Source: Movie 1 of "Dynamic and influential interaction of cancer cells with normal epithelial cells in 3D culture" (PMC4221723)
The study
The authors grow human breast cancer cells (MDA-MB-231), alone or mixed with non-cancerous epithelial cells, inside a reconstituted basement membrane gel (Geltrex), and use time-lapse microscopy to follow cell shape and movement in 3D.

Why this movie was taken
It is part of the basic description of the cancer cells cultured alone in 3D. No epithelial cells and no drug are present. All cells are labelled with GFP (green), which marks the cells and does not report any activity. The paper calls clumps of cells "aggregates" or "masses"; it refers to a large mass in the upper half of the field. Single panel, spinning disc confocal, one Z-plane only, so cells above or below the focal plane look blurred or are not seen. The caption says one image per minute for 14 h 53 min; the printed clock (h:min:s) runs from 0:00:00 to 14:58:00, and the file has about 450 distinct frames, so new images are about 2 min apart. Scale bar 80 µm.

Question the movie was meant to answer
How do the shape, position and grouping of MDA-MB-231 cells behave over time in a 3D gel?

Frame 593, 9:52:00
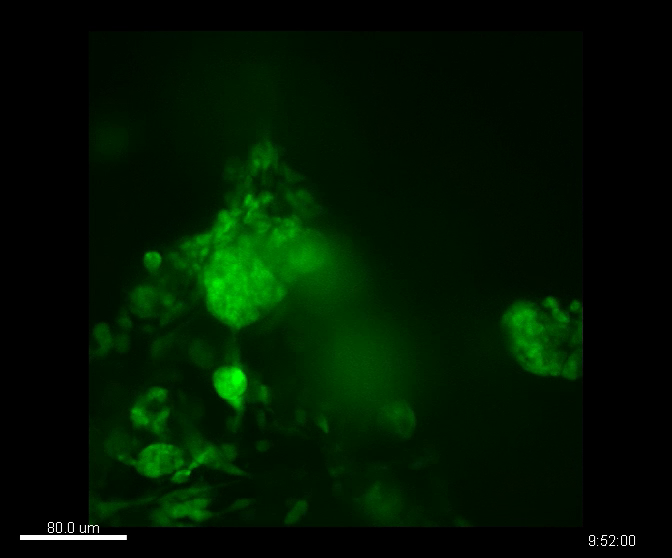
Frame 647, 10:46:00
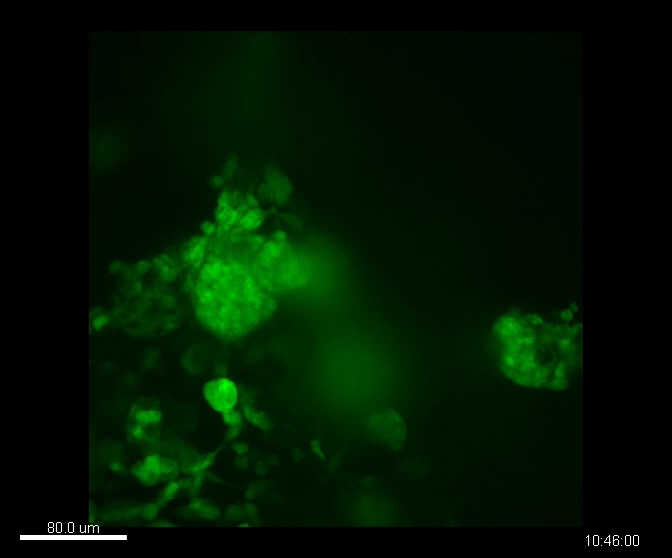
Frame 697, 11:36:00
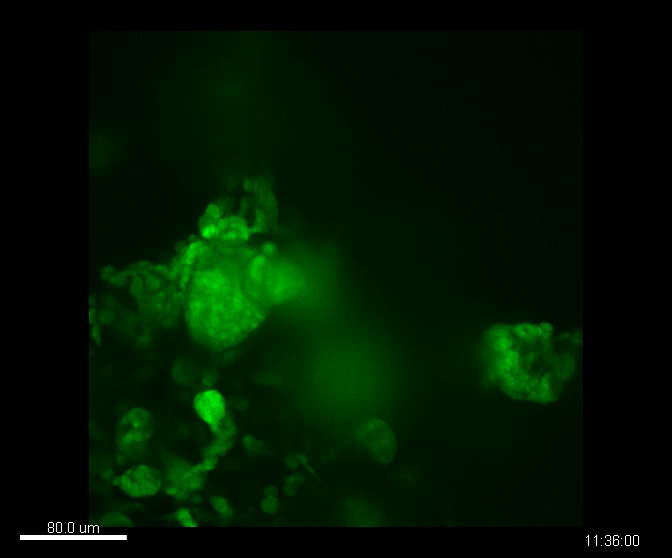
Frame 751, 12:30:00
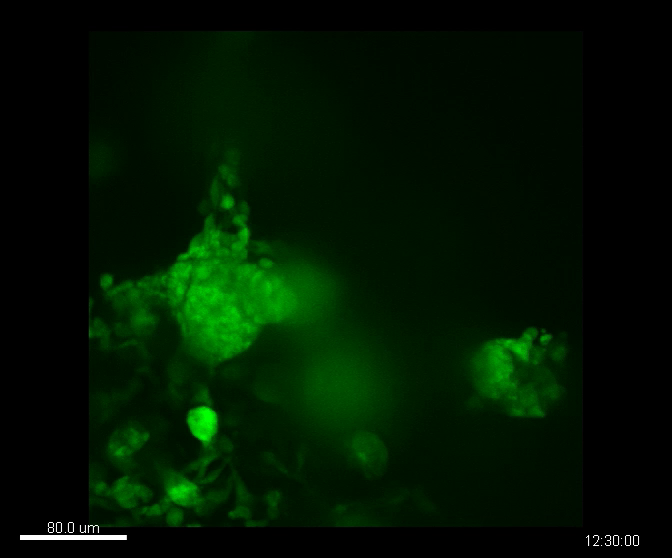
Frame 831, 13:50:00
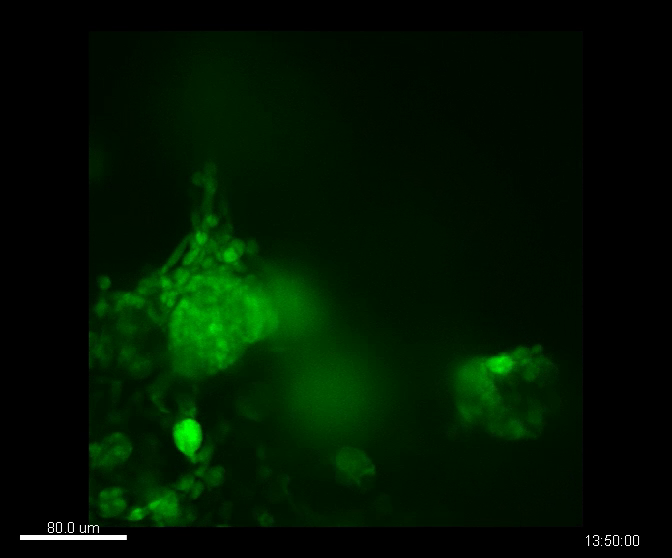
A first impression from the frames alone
The cell column appears to point at another, unfocused mass, so dispersal may be directed bridging between aggregates. Seen: from about 9:24 a broad, very dim glow lies beyond the tip of the large mass. It shifts with the sample, and the column of 12:24-14:58 points toward it. The faint streak at 6:24-7:00 lies along a similar line, and cells leaving the tip blur as they go out. Known: contractile cell clusters can align fibrous matrix between them and guide migration, mainly shown in collagen. Inference: the glow could be a large aggregate at another depth, with cells following a tense matrix tract toward it. That would explain repeated bursts on one side and a column that persists without advancing in this plane. Such guidance in a laminin-rich gel would be notable.

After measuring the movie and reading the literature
Late cell column points toward a blurred glow
A strand of breast cancer cells leaving one clump ends up pointing at a large blurred glow, but the glow was there from the start, two earlier bursts of cells did not head for it, and the clump drifted away from it, so guided bridging between clumps is possible but not shown.

The decisive tests cannot be run: Movie 1 is one focal plane, so no aggregate on the column axis, no matrix tract and no tension can be checked. The one test that could be run went against the idea that repeated bursts aim at the glow. Of three trackable bursts, one headed within 20 degrees of it; the two earlier ones missed by at least 62 and 43 degrees, even allowing for uncertainty in the fitted glow position, and missed by more in the frame of the moving mass. A fourth could not be tracked.

The observation itself holds. The glow is a separate round source about 80-105 um wide, roughly twice as bright as neighbouring directions at the same distance, and light scattered from the mass cannot reproduce it in late frames. The reader dated it too late: contrast stretching shows it from frame 1, although some later brightening is escaped cells blurring within it. In the last two and a half hours the single column lies within 3-5 degrees of the glow. The tip nearly stops in the image while the mass drifts, and the strand lengthens from 88 um (10:08) to 124 um (14:56).

These facts fit two stories. In the simpler one, cells disperse as a strand from one face of the mass and drift brings them under a distant out-of-focus mass. In the other, the strand is tethered there. Chance alignment is not negligible but not trivial, about 3-13% depending on the assumed directions. Against attraction, mass and glow separate from about 126 to 175 um. Across four other movies, only Movie 3 resembles the claim, by eye.

At 10:02-10:06 one tip cell or clump jumped outward at up to 9 um/min and then slowed. Clock and neighbours were steady. Elastic release would do this, but so would rear detachment; the base shows no clear recoil and the signal runs on past the glow centre.

The paper shows this column in Fig 1C as dissociating cells, without the glow. Contractile bridges between tumour aggregates in Matrigel, and random probes with no opposing aggregate, are in PMC4366230. What remains new is a single lengthening strand and a single jump, cause unknown. I judge ordinary dispersal with incidental late alignment likeliest (60%), bridging possible (25%).

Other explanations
1. Real bridge or tense tract to a deeper mass, at least late in the movie (about 25%). For: alignment, lengthening strand, near-fixed tip, outward decelerating jump D. Against: no second end or contact seen; masses separate; D passes the glow centre; base cells and mass show no clear recoil; bursts A and B misaimed. Rear detachment of a migrating cell would explain D as well.
2. Glow mainly the blurred crowd of cells already shed along that line (about 10%). For: a narrow streak inside it, reaching the field edge, rises with bursts. Against: the broad disc precedes the column by hours.
3. Light scattered from the mass (about 3%). Against: directional, separate motion, fit; weaker evidence in early frames, where the fit is poor.
4. Display or codec artefact (about 2%). Codec blocks and steps exist, but the object persists through the movie.

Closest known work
Nearest, PMC4366230 (opened): aggregates of tumour lines in Matrigel send out probe cells; some form cabled bridges that contract and pull aggregates together, others extend at random into regions with no opposing aggregate. Same: cell strands from aggregates in a laminin-rich gel. Differs: two ends reconstructed in 3D and contraction seen; here one end is seen and the masses separate. Both bridging and untargeted probing are therefore known. Left as new: only a possible strand lengthening as its parent mass drifts away, and one fast outward jump, each n=1.
PMC6590889 (opened passages): MDA-MB-231 aggregate coalescence in Matrigel, accelerated by fibroblasts.
PMC13768457 (opened passages): MDA-MB-231 spheroids, transient protrusions resolve into a few dominant branches, some at other focal planes.
PMC9424768 (opened passages): traction-guided migration of smooth muscle cells on Matrigel with added collagen I.
PMC6478854, PMC4791242: abstracts only.

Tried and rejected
Scattered-halo-only model: rejected for late frames, less decisive early. Missing frames or stage jump behind burst D: rejected by clock and landmarks. Contraction drawing mass and glow together: not seen, distance grows. Local column axis from intensity: too noisy (-34 to +40 deg), so core-to-tip angle used. Automatic tip finding also jumped between cells before about frame 737. Burst C: tracker hopped between cells, excluded. Tracking of the lower-right blurred mass slid to a neighbour after about frame 500; peak position checked instead. Coarse glow fit replaced by checks. Searches did not return the original acini and collagen-line paper.

